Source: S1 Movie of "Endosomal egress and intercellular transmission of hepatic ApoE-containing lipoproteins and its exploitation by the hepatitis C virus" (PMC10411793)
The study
The authors tag apolipoprotein E (ApoE), a protein carried on lipoproteins, with a fluorescent protein and use light and electron microscopy to study how it travels through and leaves human liver-derived cells, with and without hepatitis C virus.

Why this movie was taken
It belongs to the basic description of uninfected cells. Huh7-Lunet human hepatoma cells, with their own ApoE knocked down, stably express ApoE-mTurquoise2 (shown green) and also express CD63-mCherry (red; CD63 is commonly used as a marker of intraluminal vesicles sorted into late endosomes). Overlap appears yellow. Single panel, live spinning-disk confocal at 37°C; the channels were acquired one after the other, so a moving spot may show a small offset between colours. Coloured lines are trajectories of a few spots chosen by the authors. 32 frames, 3.61 s apart, 0 to 111.91 s by the printed clock. Scale bar 1 µm.

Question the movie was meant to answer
How do the ApoE and CD63 signals behave over time in a living cell, and how do they relate to each other?

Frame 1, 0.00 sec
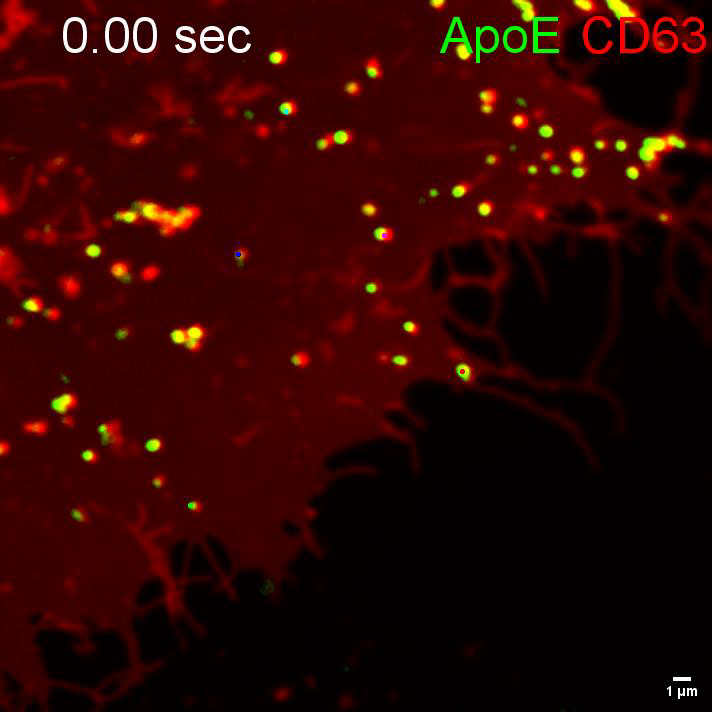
This is the thin edge of a human hepatoma cell. Hepatocyte-type cells load ApoE onto lipoproteins in the ER and Golgi and secrete them, and can also take ApoE particles back up by endocytosis. CD63 is a tetraspanin that cycles between the plasma membrane and late endosomes, where it is sorted into intraluminal vesicles; these are either degraded in lysosomes or released as exosomes when the endosome fuses with the cell surface. The movie asks whether ApoE enters this compartment and travels with it.

At the start, the two proteins already share many compartments: most bright ApoE puncta carry CD63, from the cell interior to the tapering protrusion, where several crowd together. The small, consistent sideways offset within pairs is probably sequential acquisition or registration, not separate compartments. The overlap is incomplete, since some CD63 bodies have little ApoE and a few faint ApoE spots have little CD63; these may be endosomes without ApoE cargo and secretory carriers, respectively. CD63 also coats the cell surface and outlines the branched filopodia or retraction fibres, as expected of its surface pool. Overlap at this resolution cannot show whether ApoE lies inside the endosomes, or whether it arrived by synthesis or uptake. Shared movement would be stronger evidence for a common carrier.

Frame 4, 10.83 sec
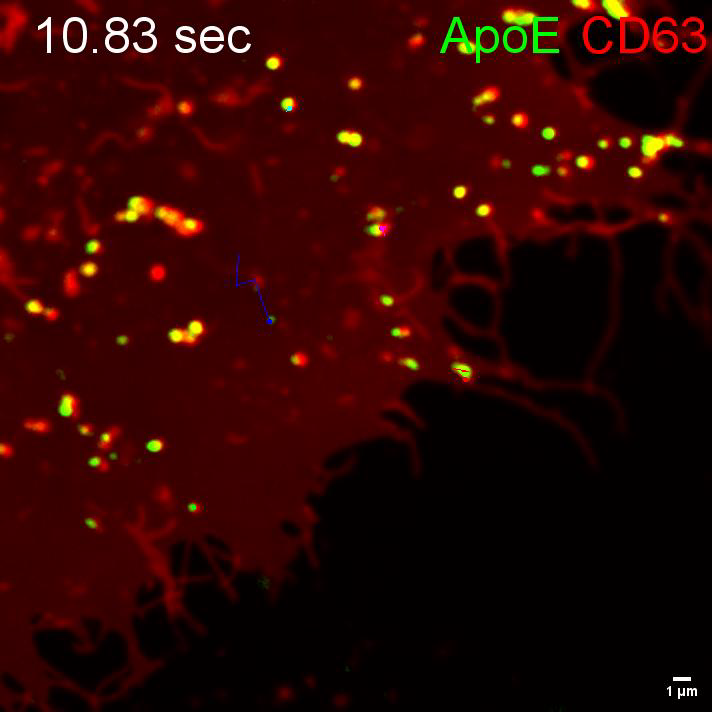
Shared movement begins to appear here. Near the cell interior, an ApoE/CD63 carrier moves about 1.8 µm in one interval, towards a neighbour, and stops about 1.3 µm from it without fusing. Its CD63 briefly trails its ApoE, then the two coincide again by 7 s, as expected if one moving carrier is imaged first for CD63 and then for ApoE. The elongated cluster also splits into two groups, each keeping both markers, which looks more like endosomes moving apart than cargo being sorted.

The cell moves these compartments unevenly. The other traced double-positive bodies only jiggle, probably tethered or confined, while a faint traced spot covers about 5 µm with a sharp turn, its last step near 0.7 µm/s. That is too fast and directed for simple diffusion and suggests microtubule motors, although no microtubules are labelled. After that step its ApoE lies about 2 µm ahead of a faint CD63 spot, so acquisition lag or true separation both remain possible.

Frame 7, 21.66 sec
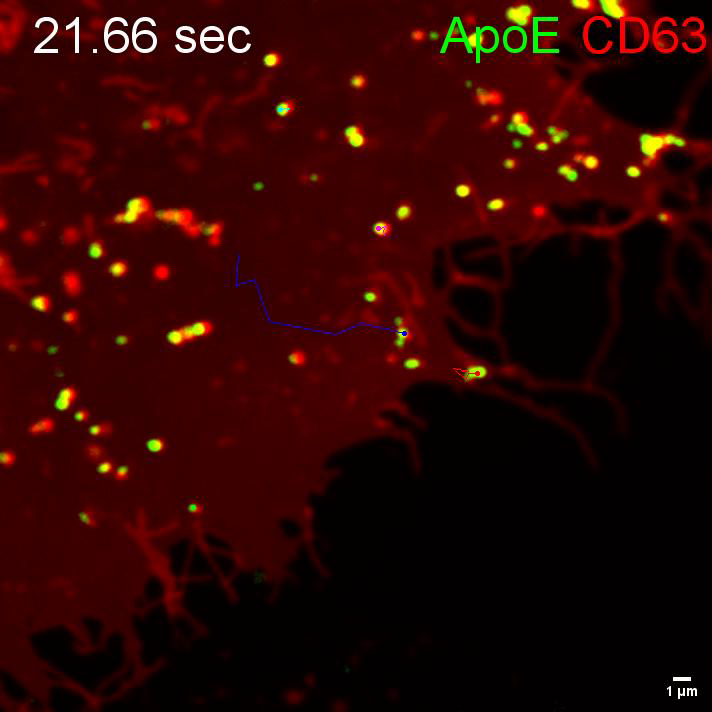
The cell carries the fast ApoE spot outward, about 7–8 µm from the interior into a group of ApoE puncta near the margin. Its steps are roughly 1.0, 0.45 and 0.65 µm/s, and this uneven, outward-biased run fits motor transport, probably by kinesin. Its CD63 is too faint to assign, and on arrival it overlaps its neighbours, so neither fusion nor release can be claimed.

Brighter carriers give better evidence that the two proteins travel together. One double-positive body in the interior moves about 1.5 µm; its markers look scattered mid-move but coincide again once it slows, as sequential acquisition would produce. Two touching bodies near the concave margin also separate, each keeping ApoE and CD63, so their contact was not lasting fusion.

The elongated cluster rejoins, then loosens again at one end. My earlier "split" was therefore reversible jostling within a chain of endosomes. Other traced bodies stay confined, and the reshaping CD63 tubules in the interior carry little ApoE.

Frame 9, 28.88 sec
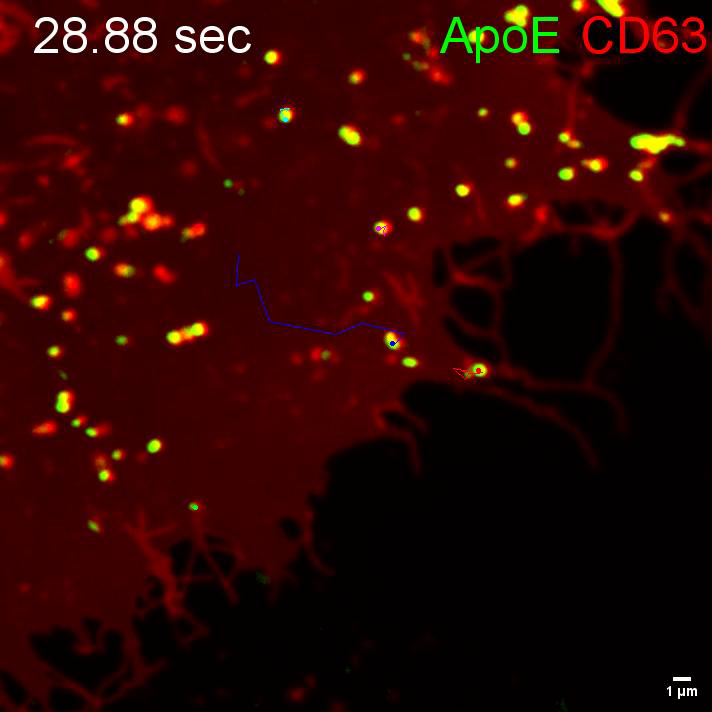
The fast carrier stops near the cell margin, beside an endosome that was already there. A double-positive body has occupied this site since the start, and the local ApoE signal rises by more than half once the carrier arrives, so the one bright, elongated body seen at 28.88 s is probably the two lying too close to resolve. The carrier turns back about 0.8 µm, then shifts no more than about 0.2 µm in the next 3.6 s. This supports motor-driven delivery followed by pausing or tethering, perhaps in the peripheral actin. Fusion with the resident endosome remains possible, and the carrier's own CD63 cannot be separated from the resident's here.

Another double-positive carrier, at the base of the protrusion, shows how movement blurs the picture. As it moves about 1 µm, its ApoE appears as two dim spots near its old and new positions, then reunites with CD63 when it settles. Some of the faint extra spots at the fast carrier's arrival may likewise have been one body captured mid-movement.

Other traced bodies remain confined, so the cell is transporting some shared ApoE/CD63 compartments while holding others. No release is evident.

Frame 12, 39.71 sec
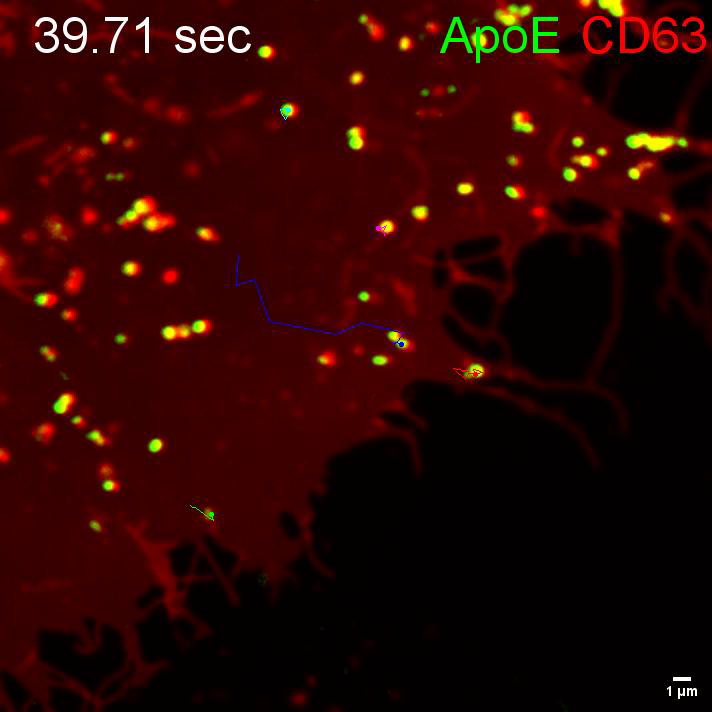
The cell mostly holds its double-positive compartments in place now, with brief moves in which ApoE and CD63 stay together. One interior body hops about 1.2 µm between 32 and 36 s, and both markers reappear at the new site. A body beside the fast carrier's endpoint retreats roughly 1.7 µm inward, smearing mid-move and then becoming compact. The faint traced spot near the retraction fibres advances about 1 µm in one step, then stalls with weak CD63 close by. Such run-and-pause movement suggests intermittent motor engagement.

The delivered carrier stays at the margin, but from 32 s the bright body there resolves into two bodies about 0.8 µm apart, and by 36 s each clearly has both markers. Because a double-positive resident was already at this site, the pair is most simply resident and carrier docked side by side, which argues against the fusion I raised. Which of the two is the carrier rests on the drawn trace.

The interior chain likewise opens into three bodies, each with both markers, so contact need not mean merging. CD63 tubules still carry little ApoE.

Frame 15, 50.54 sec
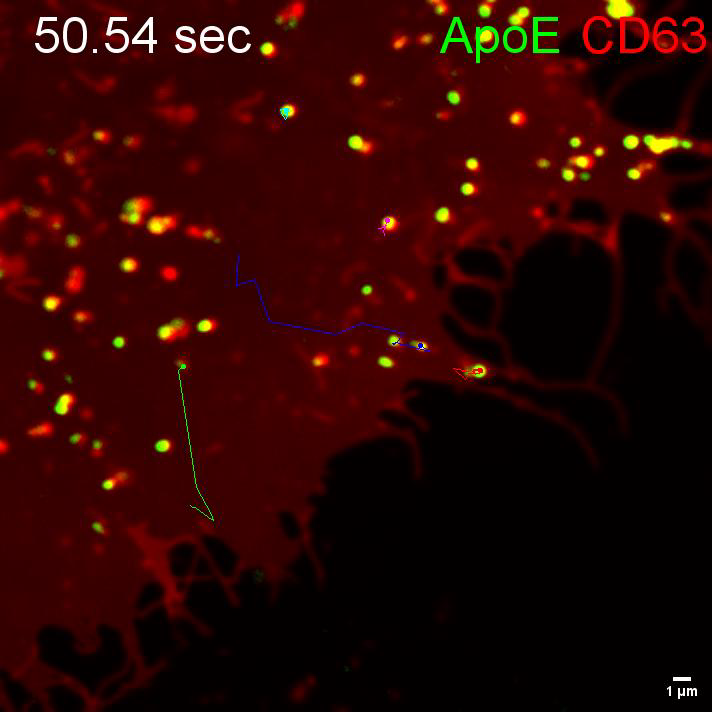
The cell now sends one of its shared carriers back inward. The faint traced spot that had stalled near the retraction fibres reverses, covering about 2 µm by 43 s and 6.5 µm in the next step, about 1.8 µm/s. It then nearly stops, with ApoE and CD63 together. This long inward run probably reflects dynein on a microtubule, which would explain how carriers shuttle both ways, though so large a jump between frames makes the spot's identity less certain.

At the margin, the delivered carrier leaves its partner, moves about 1.6 µm outward, then slips back about 0.6 µm. Both bodies retain ApoE and CD63, so docking remains likelier than lasting fusion.

Near the protrusion's base, paired ApoE spots give way to single bright bodies as they settle, consistent with capture mid-move, although merging is possible. One of these carries clearly weaker CD63 than its neighbours, so the proportion of the two proteins differs between compartments. Other traced bodies stay confined, and no release is evident.

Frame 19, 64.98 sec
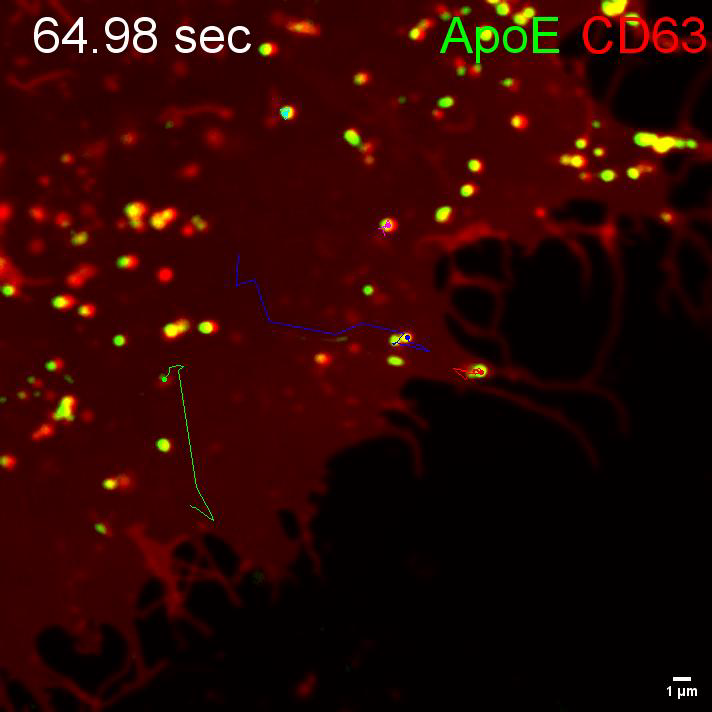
The cell keeps most of its shared ApoE/CD63 carriers close to where they settled, and the two long-range travellers now barely move. The delivered carrier slips back about 0.8 µm by 58 s and stays against its former partner, about 0.7 µm away and still distinct. This repeated separation and contact supports reversible docking, or confinement at the same site. The carrier that ran inward only creeps about 1.2 µm over 14 s beside weak CD63, as if its motors had disengaged.

In the protrusion, a double-positive body joins the chain of endosomes; merging cannot be judged.

Nearly stationary bodies show that sharing is truly incomplete: in the interior, one bright CD63 body has no detectable ApoE, which acquisition lag cannot explain. An ApoE-rich spot nearby carries only weak CD63, at the usual small offset, so it looks more like a CD63-poor endosome than a carrier without CD63. A CD63 tubule extends to about 3.5 µm with only faint ApoE near one end, perhaps recycling membrane while cargo stays behind. No release is evident.

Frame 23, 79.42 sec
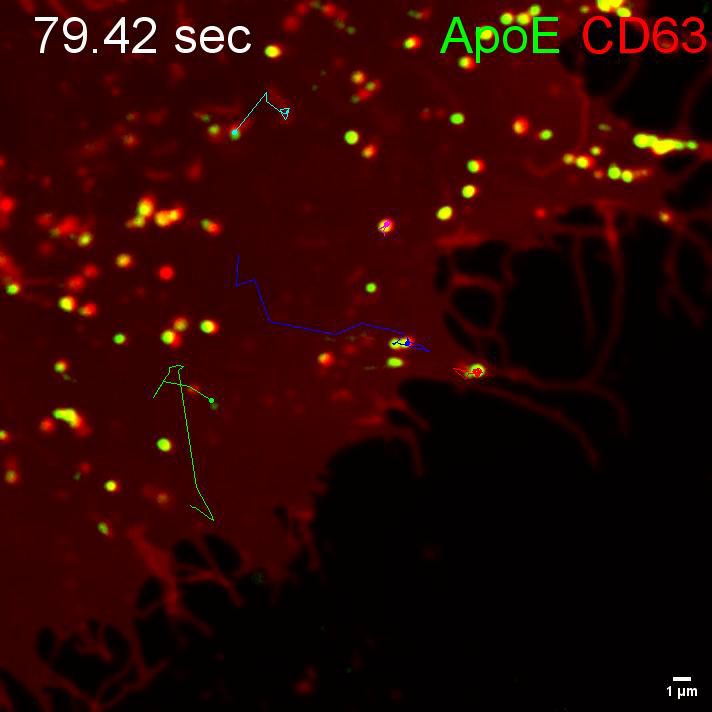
The cell frees a compartment it had held in place for over a minute. The double-positive body in the upper interior stays put until 68 s, hops about 1.3 µm, pauses, then covers about 2.8 µm deeper into the cell at roughly 0.8 µm/s. Its confinement was therefore reversible, perhaps a tether released or motors engaged, though it dims and ends near other spots, so its identity there is less secure.

The carrier that had run inward also restarts: it moves back and forth by about 1.1 µm, then travels about 3 µm back toward the margin at roughly 0.4 µm/s. Such switching suggests opposing motors, probably dynein and kinesin. In both, CD63 trails ApoE along the path, although they move in different directions. This favours one shared carrier imaged sequentially over fixed misregistration or sorting apart.

The delivered carrier remains beside its partner. Close by, a faint, wavering ApoE thread about 1.5 µm long, visible since 65 s, has hardly any CD63; it may be a tubule drawn out along a track.

The long CD63 tubule shortens to about 2 µm by 76 s and then fragments or leaves focus, while another CD63 body extends one of about 2.5 µm with no visible ApoE.

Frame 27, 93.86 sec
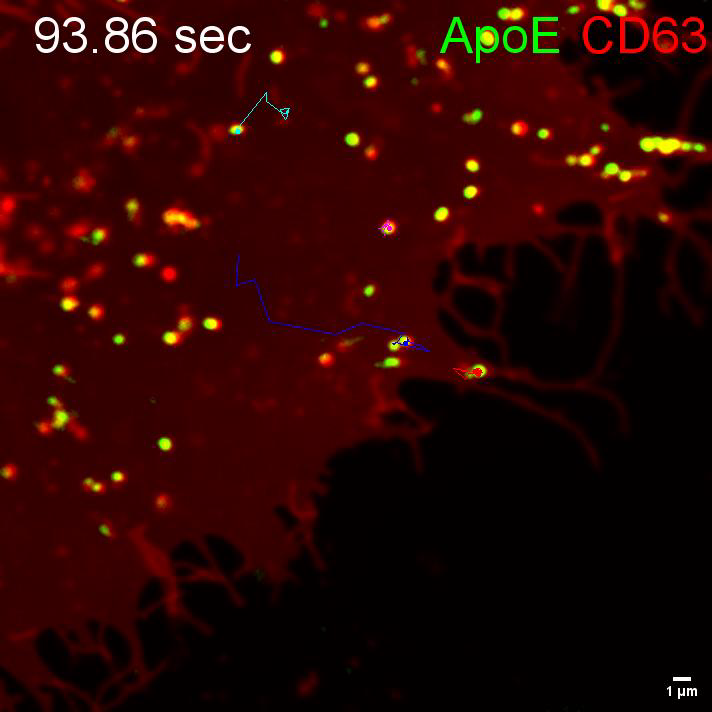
The cell again drives its long-range carrier outward, then the carrier is lost from view. It continues about 1.3 µm and then 3.1 µm toward the margin (roughly 0.9 µm/s), backs up about 1.2 µm by 90 s, and is no longer detectable at 93.86 s, when its trace also ends. A dim ApoE spot already lies at the far end of that long step at 83 s, so either the carrier jumped during the exposure or two spots were joined. Fusion with the plasma membrane would remove the carrier, but so would leaving focus, dimming or another long jump. I see no burst or spreading of either marker, so this is not evidence of secretion.

The carrier that ran deeper has stopped, and its ApoE and CD63 now coincide. That supports lag as the cause of their earlier separation and makes its identity more secure.

The interior chain partly disperses. One of its two groups smears and loses most of its local ApoE between 83 and 90 s, leaving one small ApoE/CD63 body, while the other group holds together. A cluster lower in the interior also smears, and an ApoE-bearing body leaves it with uneven CD63. These look like endosomes rearranging, though sorting cannot be excluded. The delivered carrier remains beside its partner, and most others stay confined.

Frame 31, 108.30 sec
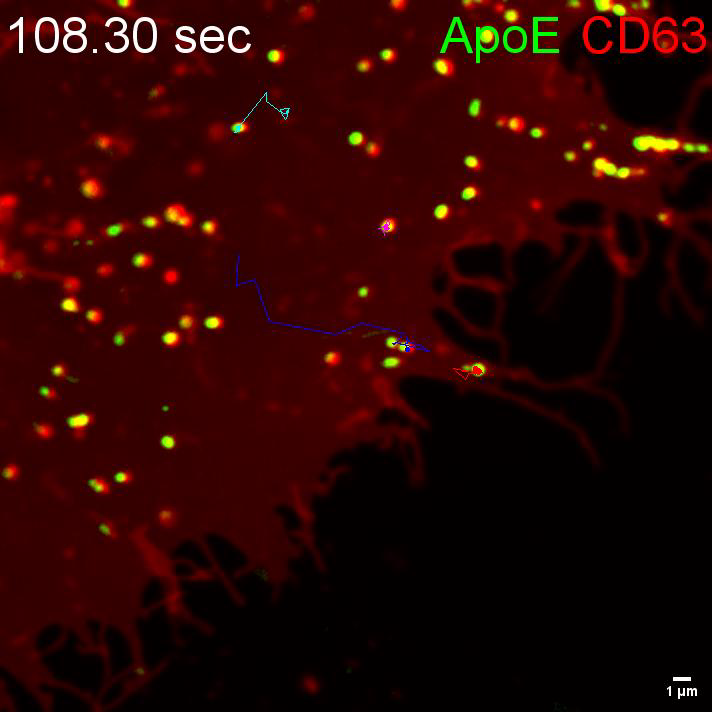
The cell continues short, local rearrangements of its ApoE/CD63 compartments. In the interior, one body leaves the end of an endosome cluster by 97 s while others approach from the opposite side, leaving several bodies in an arc. They may share a microtubule track. The departing body and one approaching body, which moves about 1 µm, each show ApoE and CD63 apart during motion but together once settled, as expected for a shared carrier imaged sequentially. The cluster that smeared lower in the interior likewise becomes a compact double-positive body by 101 s, weakening the sorting alternative I kept open.

One ApoE-rich body moves about 1.5 µm towards the arc, leaving a CD63 body behind. It still has weak CD63 beside it, so neighbours separating seems likelier than cargo sorting. A faint ApoE spot with little visible CD63 persists elsewhere, possibly a small secretory carrier.

The delivered carrier stays beside its partner, the inward-moving carrier remains parked, and no release is evident.

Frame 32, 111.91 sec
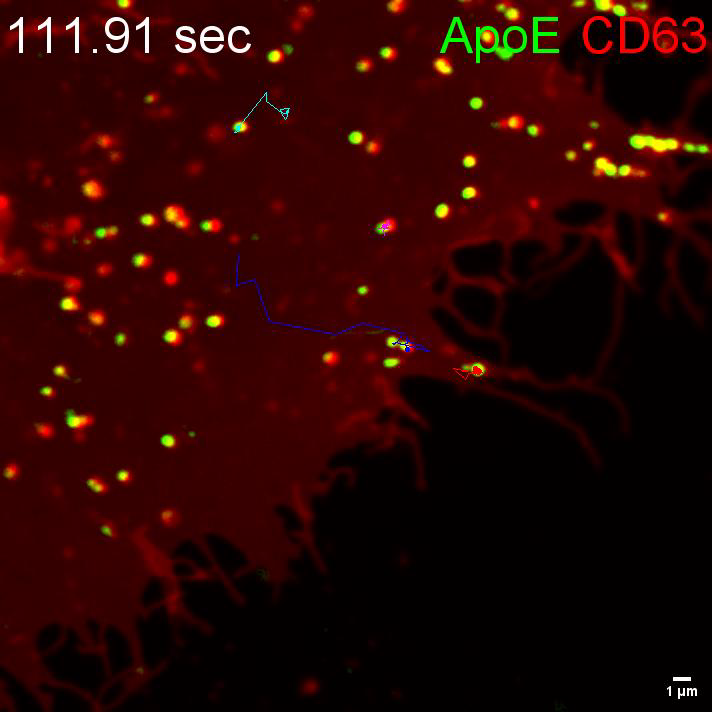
The cell ends the movie with most shared ApoE/CD63 compartments parked and only a few rearranging. The carrier that ran deeper and the delivered carrier beside its partner barely move. The faint ApoE spot with little CD63, parked since 97 s, is gone from its place, and a similar one lies about 2.1 µm nearer the margin; if it is the same spot, it moved at about 0.6 µm/s, as a motor-driven vesicle would.

In the interior arc, the ApoE-bright body at the inner end shifts about 0.7 µm away from its neighbours, with a fainter ApoE spot now beside it. At the outer end, the two markers of another body separate slightly, and beyond it a faint CD63 spot and a faint ApoE spot appear about 1.2 µm apart. They may be one dim carrier caught moving, or two vesicles. A compact body lower in the interior also becomes lopsided, with ApoE on one side and CD63 on the other. One frame cannot distinguish motion from sorting.

Over 112 s, repeated joint movement and re-coincidence after stops support common, intermittently transported carriers, probably late endosomes. The nearly stationary CD63 body without visible ApoE persists, so sharing remains incomplete. ApoE's location inside these compartments and its release remain unresolved.

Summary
Hepatocyte-type cells secrete ApoE on lipoproteins and can take it back up; CD63 cycles between the cell surface and late endosomes. At the edge of this cell, most bright ApoE bodies carried CD63 from 0 s onward. The cell held many of them nearly in place and moved others in bursts.

One carrier moved about 10 µm outward by about 22 s and stopped beside a double-positive endosome already near the margin. From about 32 s the two were resolved about 0.8 µm apart, separating and returning without lasting fusion. A second carrier reversed inward at up to about 1.8 µm/s before 50.54 s, restarted outward after 65 s and was undetectable at 93.86 s. A third, confined until 68 s, then ran inward and had parked by 83 s. These runs and reversals suggest microtubule motors alternating with tethering. In the paper's colchicine movie, the ApoE and CD63 patterns change much more slowly than in the mock-treated cells, which supports microtubule dependence. The markers often separated during motion and coincided after stops, as one carrier imaged sequentially would. No release was evident, but neither tag is designed to flash on release.

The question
The movie answers partly. It clearly shows that ApoE and CD63 share many compartments and that some of these move as units. About four in five ApoE spots have CD63 within 0.45 µm, against about one in eight by chance, and about three in five CD63 spots have ApoE. The best evidence for joint movement is the late mover, double-positive before its run and again from 83 s, and the delivered carrier, double-positive once it is resolved from its partner (36–58 s); the inward runner (50.54 s) is fainter. Many other shared bodies stay together while confined, through 111.91 s. Sharing is incomplete: CD63 also labels the surface, tubules and a persistent body without visible ApoE, while some ApoE spots have little CD63. The faint carriers' identities between frames are less certain. The movie cannot show whether ApoE is on intraluminal vesicles, how it arrived, or whether the two are released together.

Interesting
1. Double-positive bodies dwell at protrusions. One stays within about 1 µm of a retraction-fibre base throughout, and a chain in the tapering protrusion reaches about 1 µm further outward by 93.86–111.91 s. These could be peripheral docking sites. The dwelling is clear; the function is a guess. Test with TIRF and pH-sensitive CD63, which detects endosome–surface fusion (PMC5839777), and by perturbing actin or Rab27a.

2. A CD63 body never shows detectable ApoE, although it drifts only about 1 µm, and a nearby ApoE-rich spot carries only weak CD63. I am confident the unequal content is real, but not of identity. The CD63-poor compartments could be secretory or early endocytic: in HuH7 cells, internalised ApoE stays in EEA1-positive endosomes and is not seen with LAMP-1 (PMC3251589). Test with Rab5, Rab7 and Golgi-exit markers, ApoE pulse-release and labelled-ApoE uptake.

3. The two proteins also occupy different thin structures. CD63 tubules carry little ApoE, notably one about 3.5 µm long at 65 s, while a faint ApoE thread of about 1.5–2 µm near the delivery site, seen from 65 s, has hardly any CD63. Membrane and cargo may be sorted into separate tubules. Confidence is low, because thin tubules could hold either protein below detection. Test with faster simultaneous two-channel imaging, tubule markers and correlative electron microscopy.

